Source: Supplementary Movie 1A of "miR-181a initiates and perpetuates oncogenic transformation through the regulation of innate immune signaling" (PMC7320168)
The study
The authors overexpress the microRNA miR-181a in cultured human fallopian tube secretory epithelial cells, the cell type from which most high grade serous ovarian cancers are thought to arise, and test what it does to the cells. The lines are immortalized with hTERT, TP53 knockdown and mutant CDK4.

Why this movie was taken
It belongs to a live-imaging set comparing nuclear shape before and after cell division in three FT237 lines: scramble control, miR-181a overexpression, and miR-181a plus its antagomiR. This file is the control, pscram-miR, which expresses a scrambled microRNA with no known mammalian mRNA targets. Green is the SV40-GFP nuclear reporter (CellLight Nucleus-GFP), used to follow the nucleus; it is overlaid on a grey image of the cells (grey imaging mode not stated for this movie). Single panel, inverted microscope, one image every 2 min; the printed clock runs from 0 to 4 h 6 min. Scale bar 25 µm (label partly cropped).

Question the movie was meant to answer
What does the nucleus of a control cell look like over time, and if the cell divides, what do the nuclei of its daughters look like?

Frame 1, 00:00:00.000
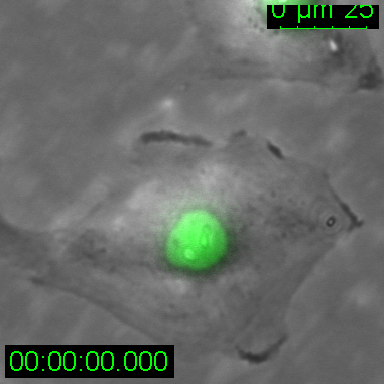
This is a fallopian tube secretory epithelial cell, kept dividing in culture by hTERT, mutant CDK4 and TP53 knockdown, so its G1 and p53 checkpoints are weakened even in this scramble control. Its nucleus is enclosed by a double membrane supported by lamins, and its shape reflects the balance between that shell, the chromatin inside and the pull of the cytoskeleton. The GFP reporter carries an SV40 nuclear localization signal, so importins should carry it through the nuclear pores and keep it concentrated inside. The reporter therefore tests the envelope as well as outlining it: GFP should spill into the cytoplasm if the envelope ruptures or is dismantled in mitosis, and return once daughter nuclei reseal and resume import. The control sets the baseline for nuclear shape before and after division, against which miR-181a can be judged.

The cell is now in interphase, spread flat and anchored, with thick dark ridges along its margins that are probably membrane ruffles. Its single nucleus is smooth, rounded and about 18 µm across, without obvious lobes or blebs, and GFP is strongly confined to it, so the envelope is closed and import is working. The outlined bodies inside are probably nucleoli, and no condensed chromosomes are evident. One frame cannot show how close the cell is to mitosis.

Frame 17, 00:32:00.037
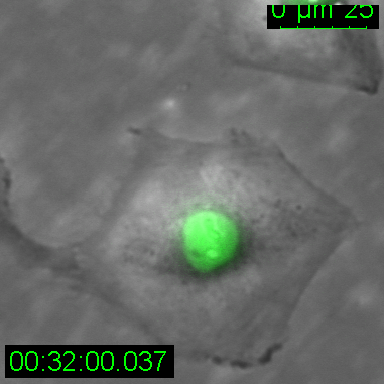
The cell remains in interphase while remodelling its edge and shifting its nucleus. The long ridge on its upper margin breaks into clumps within about 6 minutes and is almost gone by 26 minutes, while the one on the lower margin keeps changing shape. This turnover supports the ruffle reading, since actin-driven folds form and collapse within minutes. Where the ruffles fade, the upper edge becomes a smooth, inward-curving border between pointed corners, probably because actomyosin tension pulls membrane inward between remaining adhesions.

The nucleus moves about 3 µm away from the cell's long tapered side, and narrows only slightly, from about 18 to 17 µm, with a flatter flank and slightly tapered base. Its bright internal spot shifts relative to the outline, suggesting slight rotation. Cytoskeletal pulling through LINC complexes could explain these changes; early mitotic rounding is possible, but the cell is still spread. GFP stays nuclear, so the envelope has not broken down.

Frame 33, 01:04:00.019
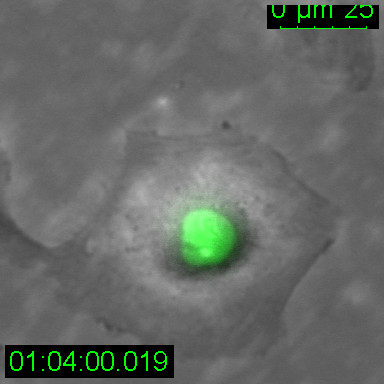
The cell is still in interphase, but its centre appears to be thickening as its margin quiets. The ruffles on the lower margin keep re-forming until about 58 minutes and are largely gone by 64, while the upper-edge ruffles flare briefly and shrink to a small knob. The pointed corner on the side facing the nucleus's flank draws in by roughly 4-5 µm. Meanwhile, the granular cytoplasm, earlier spread to either side, forms a more even collar around the nucleus, with deeper shading beside it. Together these suggest partial loss of spreading, with actomyosin drawing cytoplasm inward. Early pre-mitotic rounding would fit, but so would ordinary retraction or a focus change.

The nucleus is about 16-17 µm across, slightly shorter. One lower flank looks notched where the cell is darker, but its GFP outline dips there by less than 0.5 µm, so the nucleus is still smoothly rounded. Its bright body persists, and I see no condensed chromosomes. GFP remains strongly nuclear, so the envelope is intact: whatever is reshaping the cell has not yet opened the nucleus. The neighbouring cell also withdraws its edge, so such movement need not signal division.

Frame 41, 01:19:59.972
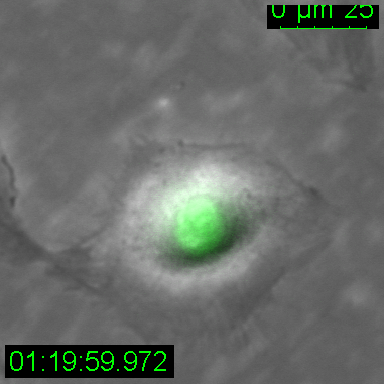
The cell is now probably entering mitosis: it is pulling up from the substrate as its nuclear interior reorganizes, mostly after 74 minutes. A last ruffle flares on the upper margin at about 70-74 minutes and subsides. The granular cytoplasm then gathers into a compact, strongly shaded dome about 40 µm across, while the surrounding skirt thins and its lower edge becomes streaky, perhaps leaving retraction fibres. This strengthens the earlier rounding interpretation. In other cells, Cdk1 weakens adhesions while RhoA-driven cortical tension and osmotic pressure round the cell, making room for a spindle (PMC7423972).

The nucleus keeps a smooth outline, about 16 µm across by 76 minutes. Its bright body fades by about 78, leaving a mottled interior, consistent with nucleolar disassembly and chromatin condensation in prophase, though no chromosomes are resolved. GFP barely changes until 76 minutes, then dims by about a fifth inside while the cytoplasm beside it rises from roughly 3% to 13% of the nuclear level. Early leakage through a failing barrier is therefore likely, although doming also thickens the cytoplasm there. The nuclear outline persists, so full envelope breakdown is not yet shown.

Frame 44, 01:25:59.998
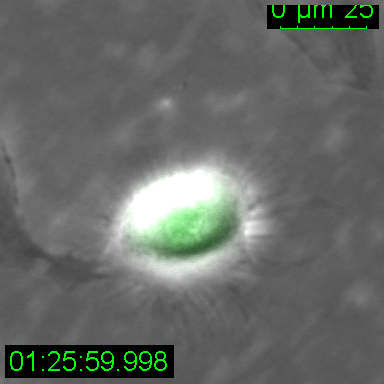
The cell has rounded up into mitosis, and its nuclear envelope has probably broken down. The nuclear outline, still readable at 80 minutes, blurs by 82 and can no longer be traced by 84-86. GFP, meanwhile, weakens in the centre and spreads to the lower cell edge, as expected once the barrier and its pores are dismantled and import can no longer retain the reporter. In other cells, Cdk1 drives this by phosphorylating lamins and nucleoporins, giving spindle microtubules access to chromosomes. The centre stays brighter and mottled, perhaps from chromosomes or incomplete mixing, but no metaphase plate is resolved; glare from the rounded cell hides its upper half.

The cell body contracts from about 40 to 35 µm long and stands much taller, mostly between 82 and 84 minutes. Its thin skirt retracts, leaving radiating strands that strengthen the retraction-fibre reading. Such fibres keep mitotic cells anchored and can guide spindle orientation. Rounding and GFP release together favour mitosis over ordinary retraction or simple defocus.

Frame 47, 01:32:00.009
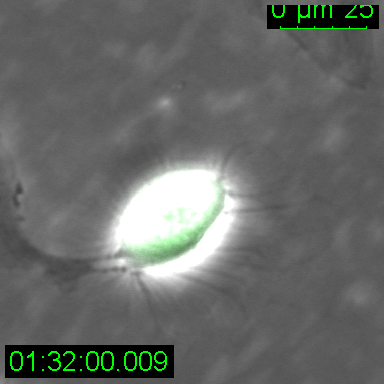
The cell is still completing its mitotic rounding and is probably in prometaphase, when spindle microtubules capture chromosomes. Cortical tension is drawing in the last of the thin skirt. The flank facing down and away from the tapered side retracts about 4-5 µm, mostly after 88 minutes, leaving a smooth, steep edge. The body stays about 35 µm long, so it is still an ellipsoid rather than a sphere, but its long axis swings by roughly 15-20°. Retraction fibres now gather into distinct, partly beaded strands at its two ends, where surviving adhesions probably hold it elongated. In other cells, such fibres pull on the cortex and help orient the spindle, though no spindle is visible here.

GFP reaches the cell edge and no nuclear outline returns, supporting envelope breakdown. The central mottling could be chromosomes, but spreading glare from the taller cell hides most of the interior, so neither alignment nor a metaphase plate can be judged.

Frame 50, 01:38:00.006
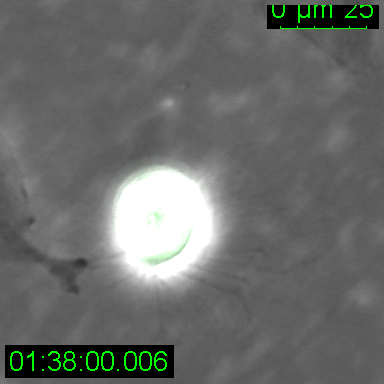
The cell now rounds up almost completely. It barely changes until 94 minutes, then its long axis collapses from about 35 µm to a nearly circular outline about 26-28 µm across by 98. Most of this comes from the end away from the tapered side drawing in as its strands fade. That supports the idea that surviving adhesions held the cell elongated: once they yield, cortical actomyosin tension and internal pressure probably pull it toward a sphere.

At the tapered side, the dark process beyond the cell condenses into a forked, knobbed stub, linked to the cell by only faint strands. It may be the cell's own abandoned tail or a neighbour's edge. Fine fibres still radiate from the lower margin, so some anchorage persists.

No nuclear outline reforms, and GFP still reaches the cell edge, so the envelope probably remains open. The cell is plausibly in prometaphase or metaphase, but glare hides all but a small central patch, and no plate is resolved.

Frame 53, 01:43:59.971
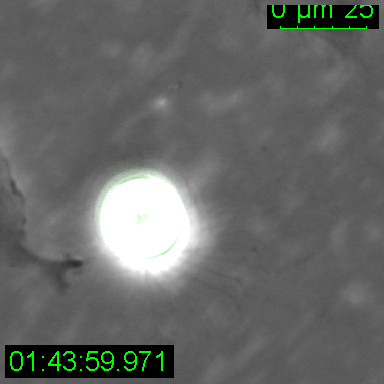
The cell is holding in mitosis as a compact round body, probably in prometaphase or metaphase about 20 minutes after apparent envelope breakdown. It tightens only slightly, from about 27-28 to 25-26 µm across, and neither elongates nor furrows, so I see no sign of anaphase or cytokinesis. In other cells, the spindle checkpoint imposes this pause until every kinetochore has attached to microtubules, but glare from the tall cell leaves too little of the centre visible to judge chromosome alignment. No nuclear outline returns.

Relative to its surroundings, the cell shifts about 2-3 µm toward the tapered side. The lower fibres fade, and the opposite flank becomes straighter, so uneven release of residual adhesions could let it recoil that way; defocus may contribute to the fading.

The forked process stays behind and joins a larger, ruffling margin beyond it, making a neighbour's edge more likely than this cell's abandoned tail.

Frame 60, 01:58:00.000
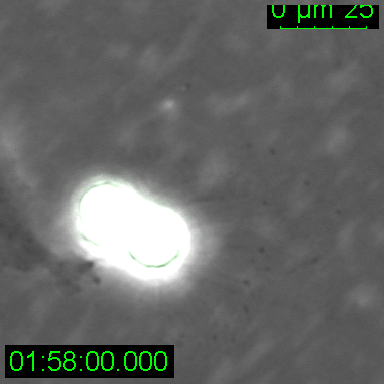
The cell has left its mitotic hold and begun to divide, with a cleavage furrow now pinching it into two similar lobes. It changes slowly at first: the round body becomes oval by 108-112 minutes, and its lower flank flattens, then dents slightly by about 114. Between 116 and 118 minutes it lengthens abruptly to about 34 µm and both flanks indent, leaving a waist about 16-17 µm wide. Anaphase therefore probably began a few minutes earlier, about 30 minutes after apparent envelope breakdown. In other cells, checkpoint release activates APC/C, cohesin is cut, and the elongating spindle directs RhoA to the equator, where an actomyosin ring contracts.

The matched lobes favour a bipolar, symmetric division, with one daughter forming toward the tapered side and neighbour. Glare hides the chromosomes, so segregation cannot be checked. The arcs within the lobes follow the glare's edge and should not be read as re-formed nuclear envelopes; no daughter nuclei are visible yet.

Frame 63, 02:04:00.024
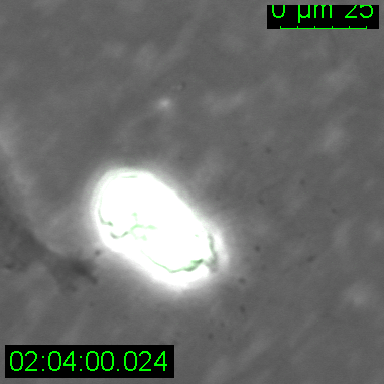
The cell is now in cytokinesis, and both daughters are already roughening their edges. Between 118 and 122 minutes the furrow cuts into the lower flank far more than the upper, so ingression looks one-sided. In other cells, uneven cortical tension or adhesion can bias an otherwise circumferential actomyosin ring this way.

A small knob forms on the daughter facing away from the neighbour by 120 minutes, and another on its sister by 122. By 124 both lower edges are ragged. These are probably blebs or early ruffles, as polar cortex relaxes and respreading begins. The pair also lengthens by about 5 µm and shifts several micrometres away from the neighbour, mostly in the last 2 minutes, perhaps through uneven new attachment.

The outer notch abruptly fills in, while branching lines persist between the lobes. Daughters pressed together or protrusions bridging the cleft are more likely than furrow regression, but later frames must decide. Glare still hides daughter nuclei and any return of nuclear GFP, and abscission is not shown.

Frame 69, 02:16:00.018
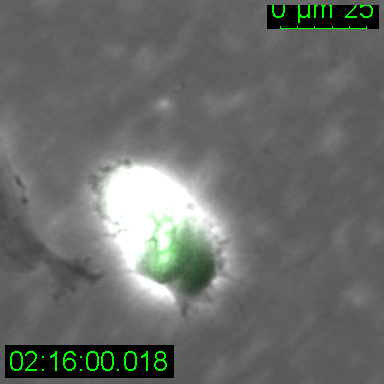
The daughters are leaving mitotic rounding and re-attaching to the substrate, with the one farther from the neighbour ahead. Both edges bleb or ruffle vigorously at 126-128 minutes, then quieten by about 130-132 as a finely knobbed fringe appears around the daughter nearer the neighbour. The farther daughter pushes out a low apron at 134 and by 136 loses most of its glare, while spikes up to about 6 µm long radiate from its margin. This suggests rapid thinning, as falling Cdk1 activity probably lets adhesions rebuild and Rac- and Cdc42-driven actin protrude, perhaps along surviving retraction fibres. Its sister remains tall.

The outer waist is faintly visible again at 126-128 minutes, arguing against early regression, but then fills. Flattened daughters pressed together remain likely, though no clear boundary or abscission is seen. GFP now shows across much of the flattening daughter, brighter and patchy toward its sister. Import may be restarting there, but residual glare could explain the patch, and no rounded nucleus is yet resolved.

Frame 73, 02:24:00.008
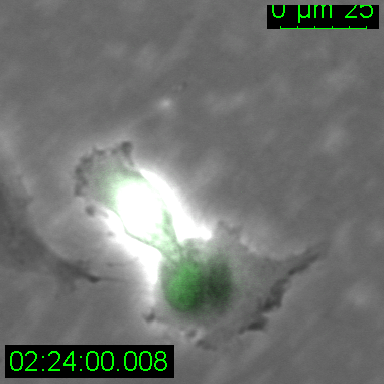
The daughters are pulling apart, and the one farther from the neighbour is rebuilding a nucleus that can import. Its GFP, diffuse and patchy at 136 minutes, gathers into a smooth oval about 10 by 15 µm by 142-144, while the surrounding cytoplasm dims. This favours import through a resealed envelope over residual glare, about 25 minutes after the furrow appeared. The nucleus is smaller than the mother's and has no obvious lobes, though its border is soft. The dark mass beside it carries little GFP and is probably thick cytoplasm.

That daughter's front advances at roughly 2 µm/min into a broad lamella edged with thick ruffles, probably driven by Arp2/3-dependent actin. Its sister extends a scalloped apron in the opposite direction but remains tall, hiding its nucleus.

This opposed spreading probably stretches the junction, now a tapered neck about 5 µm wide. The neck argues against furrow regression, but no midbody or abscission is visible.

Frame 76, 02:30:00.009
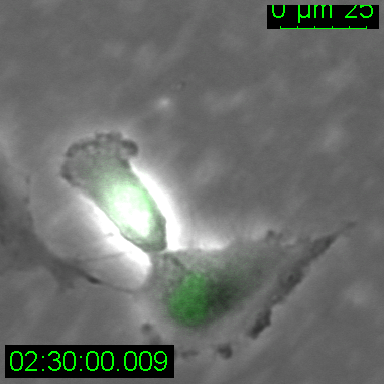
The daughters are now nearly separate, joined by what is probably a thin intercellular bridge. The neck, about 5 µm wide at 144 minutes, tapers sharply by 148. By 150 the sister nearer the neighbour has a blunt rear end, and a dark strand roughly 1 µm wide and 9 µm long runs from there toward the other daughter's nucleus. This makes furrow regression very unlikely. In other cells, such a bridge contains bundled microtubules and a midbody until ESCRT-III cuts it; a membrane fold could look similar, and neither midbody nor abscission is visible.

The farther daughter polarizes: its ruffles merge into a nearly straight front about 40 µm long, while thick cytoplasm stretches forward and the nucleus remains behind. That nucleus keeps its GFP and stays about 11 by 15 µm, without obvious lobes, supporting a sealed envelope. Its sister advances more slowly and thins, exposing a bright GFP-edged oval, probably its nucleus, though glare still prevents judging its shape.

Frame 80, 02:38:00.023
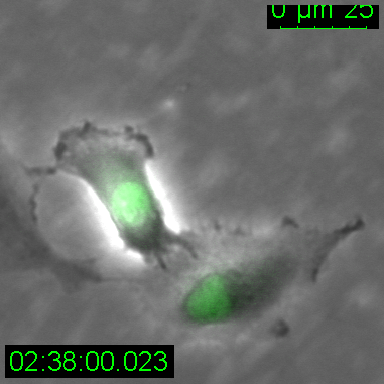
Both daughters now have single, closed nuclei. As the daughter nearer the neighbour thins, mostly after 154 minutes, its glare gives way to a smooth GFP oval about 11 by 13 µm, confirming the earlier suspicion. GFP is concentrated there above a weaker cytoplasmic haze, so import has probably resumed; brighter spots inside may be residual glare. Its sister's nucleus gains a little GFP while her cytoplasm dims, from about 8- to 12-fold over the cytoplasm, as expected of continuing import. That nucleus changes from an oval to a rounded teardrop about 14 µm long, perhaps as cytoskeletal forces pull it forward roughly 4 µm. Neither has obvious lobes or separate fragments.

The sister's straight ruffled front breaks up, leaving a short forked ruffle at one corner, while small ruffles appear along its upper margin. The other daughter's front fans from about 22 to 28 µm wide.

The supposed bridge now looks less certain: by 154 minutes the rear carries at least two strands, and by 158 several spikes end short of the sister's nucleus. These are probably retraction fibres or protrusions overlying her lamella, so abscission cannot be timed.

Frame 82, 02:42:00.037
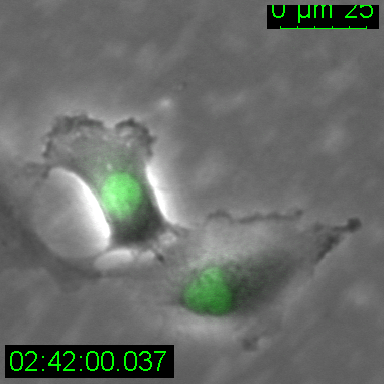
Both daughters keep spreading and thinning while holding closed nuclei. The one nearer the neighbour widens its front from about 28 to 32 µm and splits it into two ruffled lobes, probably as separate zones of actin assembly compete. Its nucleus follows about 3 µm forward, perhaps drawn by the cytoskeleton, and stays a smooth oval about 11-12 by 13 µm. The bright spots inside it fade as the flanking glare shrinks, supporting the residual-glare reading.

Its sister shifts protrusion from the far corner to her upper margin, where scattered ruffles join into a thin line about 27 µm long. Her nucleus keeps its GFP but becomes a rounded triangle with faint mottling, possibly chromatin or nucleoli re-forming. Its GFP outline dips inward at the lower edge and beside the upper tip, each by less than 1 µm. These are too shallow to call lobes, so one control daughter is smooth while the other is already slightly indented.

The rear spikes shorten by roughly 2-3 µm and light gaps open around them, favouring retraction fibres, though a fine bridge cannot be excluded.

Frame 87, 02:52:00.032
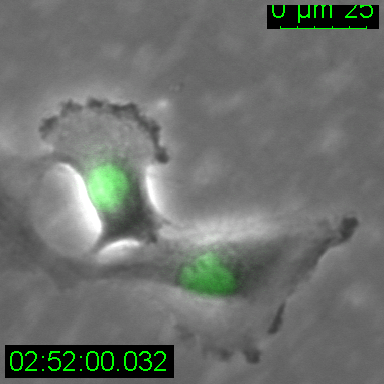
The daughters are polarizing in different ways, and the sister farther from the neighbour now reshapes her nucleus as she redirects protrusion. Her upper-margin ruffles dwindle and are gone by about 170 minutes, while new ones spread along her lower margin from 164 and almost meet the old far corner at 170. This is probably competition between actin-assembly zones. Her nucleus shifts about 4-5 µm toward the fading margin. It loses the lower dent by about 166-168, so that was transient, but flattens from about 14 by 14 to 16 by 12-13 µm. Its straightened base follows the concave border of thick cytoplasm, suggesting compression by contractile actin. By 172 its GFP outline carries a notch about 1 µm deep in the upper flank, beside a low bulge, so the surface itself is indented; dark bars nearby could be folds or nucleoli. The nucleus stays in one piece and GFP stays nuclear.

The other daughter fuses her two ruffled lobes into one continuous arc about 37 µm wide, mostly by 168. Her nucleus remains a smooth oval, although a bright patch persists inside it, so the earlier fading was incomplete. Her rear spikes lengthen and shorten, leaving a fine bridge unresolved.

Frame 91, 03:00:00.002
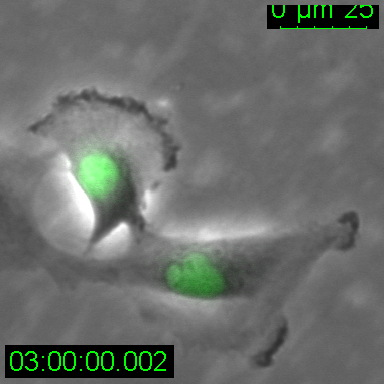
The daughter nearer the neighbour is becoming front-led, while her sister concentrates protrusion at two corners. The first daughter's ruffled arc widens from about 37 to 44 µm and advances roughly 3 µm, probably through branched actin assembly. Her nucleus follows about 4 µm, staying a smooth oval, and its bright patch largely fades. Her rear narrows into tails separated by a deepening light gap, probably as tension detaches membrane between remaining adhesions. Small spikes roughen the flank facing her sister; a bridge there remains unresolved.

The sister briefly restores a continuous ruffled front by 174 minutes, but its middle vanishes by 178 as the lower-margin ruffles also dwindle. The quiet edge curves inward between two ruffling corners, suggesting actomyosin tension between adhesions. Her nucleus drifts about 3-4 µm back toward the other daughter and lengthens slightly, from about 16 to 17 µm while staying 12-13 µm wide, so the flattening has not relaxed. The notch in its upper flank persists, still about 1 µm deep, but GFP remains nuclear and no separate lobe is clear.

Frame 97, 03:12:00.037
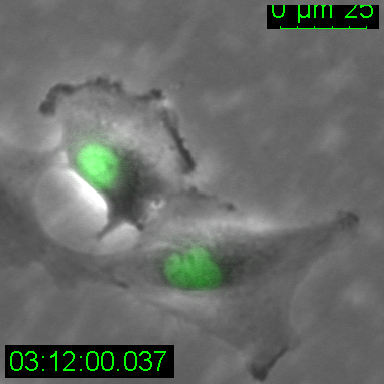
The sister farther from the neighbour opens a new protrusive zone toward the other daughter, probably as actin assembly shifts there from her two far corners. Small ruffles appear beyond her quiet upper margin by 184-186 minutes and advance as a low apron that narrows most of the gap by 190-192, probably bringing the daughters' edges together. Her corner ruffles shrink meanwhile, the upper one most. Her nucleus stays about 17 by 12-13 µm with GFP confined, and the dark bars in its upper flank look sharper. They lower the GFP only slightly and could be folds or nucleoli, but the notch beside them, nearly 1 µm deep, lies in the GFP outline itself and so is a real indentation. A control nucleus can therefore be grooved without splitting into lobes.

The daughter nearer the neighbour steers away from it: one side of her front advances about 6 µm, the neighbour-side corner draws in, and by 192 the arc breaks. Her longer tail shortens by about 6 µm as rear adhesions probably yield, and her smooth oval nucleus follows roughly 3 µm forward. The new apron obscures any bridge, so abscission remains unresolved.

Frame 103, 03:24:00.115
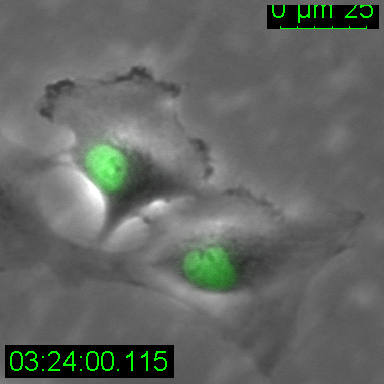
Both daughters are reorganizing around their shared side. The farther sister gives up her two old corners: their ruffles thin from about 194-198 minutes and are nearly gone by 204. Her newer apron keeps ruffling and its active edge moves about 12 µm along her upper margin, probably because actin assembly has shifted there. Her nucleus moves about 4 µm away from the other daughter and shortens from about 17 to 16 µm, yet its upper notch and dark bars persist, so the indentation does not depend only on elongation. Its GFP is still rising slightly and is now roughly 30-fold above the thin cytoplasm around it, so import is still filling this nucleus.

The daughter nearer the neighbour advances both her front and sister-facing ruffle by 3-5 µm. Her thick cytoplasm swings toward the sister as one rear tail is absorbed into a smooth, inward-curving edge, probably under actomyosin tension. A small knob from that tail stays in the light gap; it may be a residual adhesion or a midbody remnant, so abscission remains unproven. Her nucleus stays smooth, about 14 by 11 µm, with clearer dark spots, probably re-forming nucleoli. GFP remains nuclear in both daughters, so both envelopes are holding.

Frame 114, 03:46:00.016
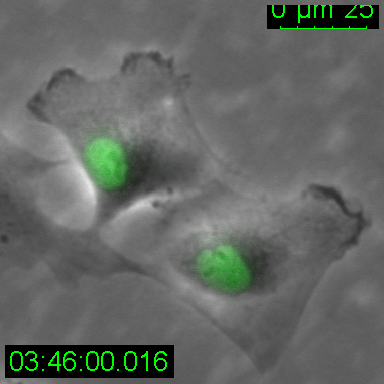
The daughters now drive protrusion apart rather than along their shared side. Both inner ruffles collapse quickly: the sister-facing ruffle of the daughter nearer the neighbour is gone by 208 minutes, and the farther sister's apron by about 216. Smooth, inward-curving edges replace them, probably as contact between the cells suppresses Rac-driven actin assembly and tension takes over. The farther sister instead re-ignites her upper far corner from 208, building a thick ruffled front about 20 µm long, so she had not permanently given it up. The other daughter advances about 4 µm and splits her front into two lobes.

The farther nucleus follows about 4-5 µm toward the new front and stays about 16 by 12 µm. The notch in its GFP outline shallows somewhat but remains, at about 0.6-0.8 µm, so it is still an indentation rather than a lobe. Inside, the dark features sort into short bars and one round body about 3 µm wide that hardly lower the GFP, probably nucleoli taking shape. The sister's nucleus stays smooth but lengthens from about 14 to 15-16 µm, with several dark spots of its own. Its GFP does not rise as it enlarges, so spreading and flattening could account for the larger outline. GFP remains nuclear in both. Two small knobs persist at the shared border; either could be a midbody remnant, but abscission remains unproven.

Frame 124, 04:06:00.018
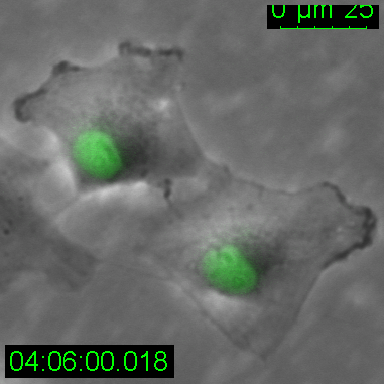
The daughter nearer the neighbour is migrating away from her sister, and this control division ends with one closed nucleus per cell. Her front advances about 3-4 µm in both lobes while her rear wedge withdraws, leaving a nearly straight border, probably through actomyosin contraction as old adhesions release. Her nucleus follows about 3 µm and remains a smooth oval, about 15 by 12 µm. It is larger than when first resolved (11 by 13 µm), but its GFP content and outlined area are steady over these 20 minutes, so the nucleus is no longer visibly filling; flattening could explain part of the earlier increase.

The farther sister widens her ruffled front to roughly 28 µm as her trailing tip retracts slightly. Her nucleus, about 16 by 12 µm, keeps its shallow upper notch, under 1 µm deep, with a groove beside it; it remains undivided, with no separate lobe.

The shared knobs line up into a short rod with a fine strand toward the sister. A midbody remnant, surviving bridge or retraction fibre would fit, so abscission remains unproven. GFP stays nuclear in both, but one division cannot define the control range.

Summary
This fallopian tube secretory cell completes one apparently bipolar division, dismantling and rebuilding its nucleus as it detaches and respreads. Importins keep the SV40-GFP reporter inside a closed envelope; from 0 to about 76 min it stays in a single rounded nucleus while actin ruffles remodel the cell edge. The cell then rounds, probably through actomyosin tension and weakened adhesions. GFP probably begins to leak at 78-80 min, and the nuclear outline disappears as it spreads at about 82-86 min, indicating probable envelope breakdown. The cell becomes nearly spherical by 98 min, held by retraction fibres, and a furrow appears at 116-118 min. Chromosomes and the spindle are never resolved.

The daughters bleb, reattach and extend ruffled fronts. GFP gathers into one nucleus in the farther daughter by 142-144 min and becomes visible in her sister by 154-158 min, indicating resealed envelopes and resumed import. In the farther daughter, where the signal is not clipped, nuclear GFP keeps rising until about 200 min and then levels off. Through 246 min both keep GFP nuclear while repeatedly relocating protrusions. Abscission remains unproven.

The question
Before division, this control nucleus is single, smooth and rounded, about 18 µm across at 0 min and 16 µm by 76 min, without a measurable dent. The cell does divide, and each daughter receives one closed nucleus without separate lobes, fragments or visible micronuclei. The nearer daughter's stays a smooth oval, ending at about 15 by 12 µm; the farther one's changes shape and keeps a shallow upper notch (about 16 by 12 µm at the end). That notch is at most about 1 µm deep, whereas the single interphase nucleus in the study's miR-181a movie has clefts of roughly 2-4 µm. The 0, 172 and 246 min frames show this best. The movie answers clearly for this cell, but glare hides segregation and early reassembly, and one division cannot define the control range or the effect of miR-181a.

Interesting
First, the farther daughter's nucleus indents and flattens as she redirects protrusion, and later recovers only slightly. The notch lies in the GFP outline, so it is not merely a nucleolus mimicking a cleft, although the dark bars beside it may be nucleoli. Cytoskeletal compression may groove a normal nucleus; I am fairly sure of the shape, less of the cause. Confocal imaging of lamin, nucleoli and actin, with LINC disruption or myosin inhibition, would test it.

Second, the furrowing pair at 118 min lies about 60° from the mitotic cell's long axis at 92-94 min, and the pair turns roughly 40° further by 136 min. The cell is already oval along the new axis by 108-112 min, so most of the difference precedes the furrow. In HeLa and NIH/3T3 cells the long prometaphase axis usually predicts spindle orientation (PMC12193269), so this cell may have lost that cue when it rounded fully or turned as a whole. Tubulin and histone labels on patterned adhesions would separate these.

Third, the farther daughter flattens earlier, and her nuclear GFP becomes readable over 10 min sooner. Contact with the neighbour might delay her sister. Unequal spreading is clear; unequal import is doubtful because glare hides the taller cell, and both nuclei end with similar total GFP. Confocal import measurements in isolated and neighboured pairs would test it.

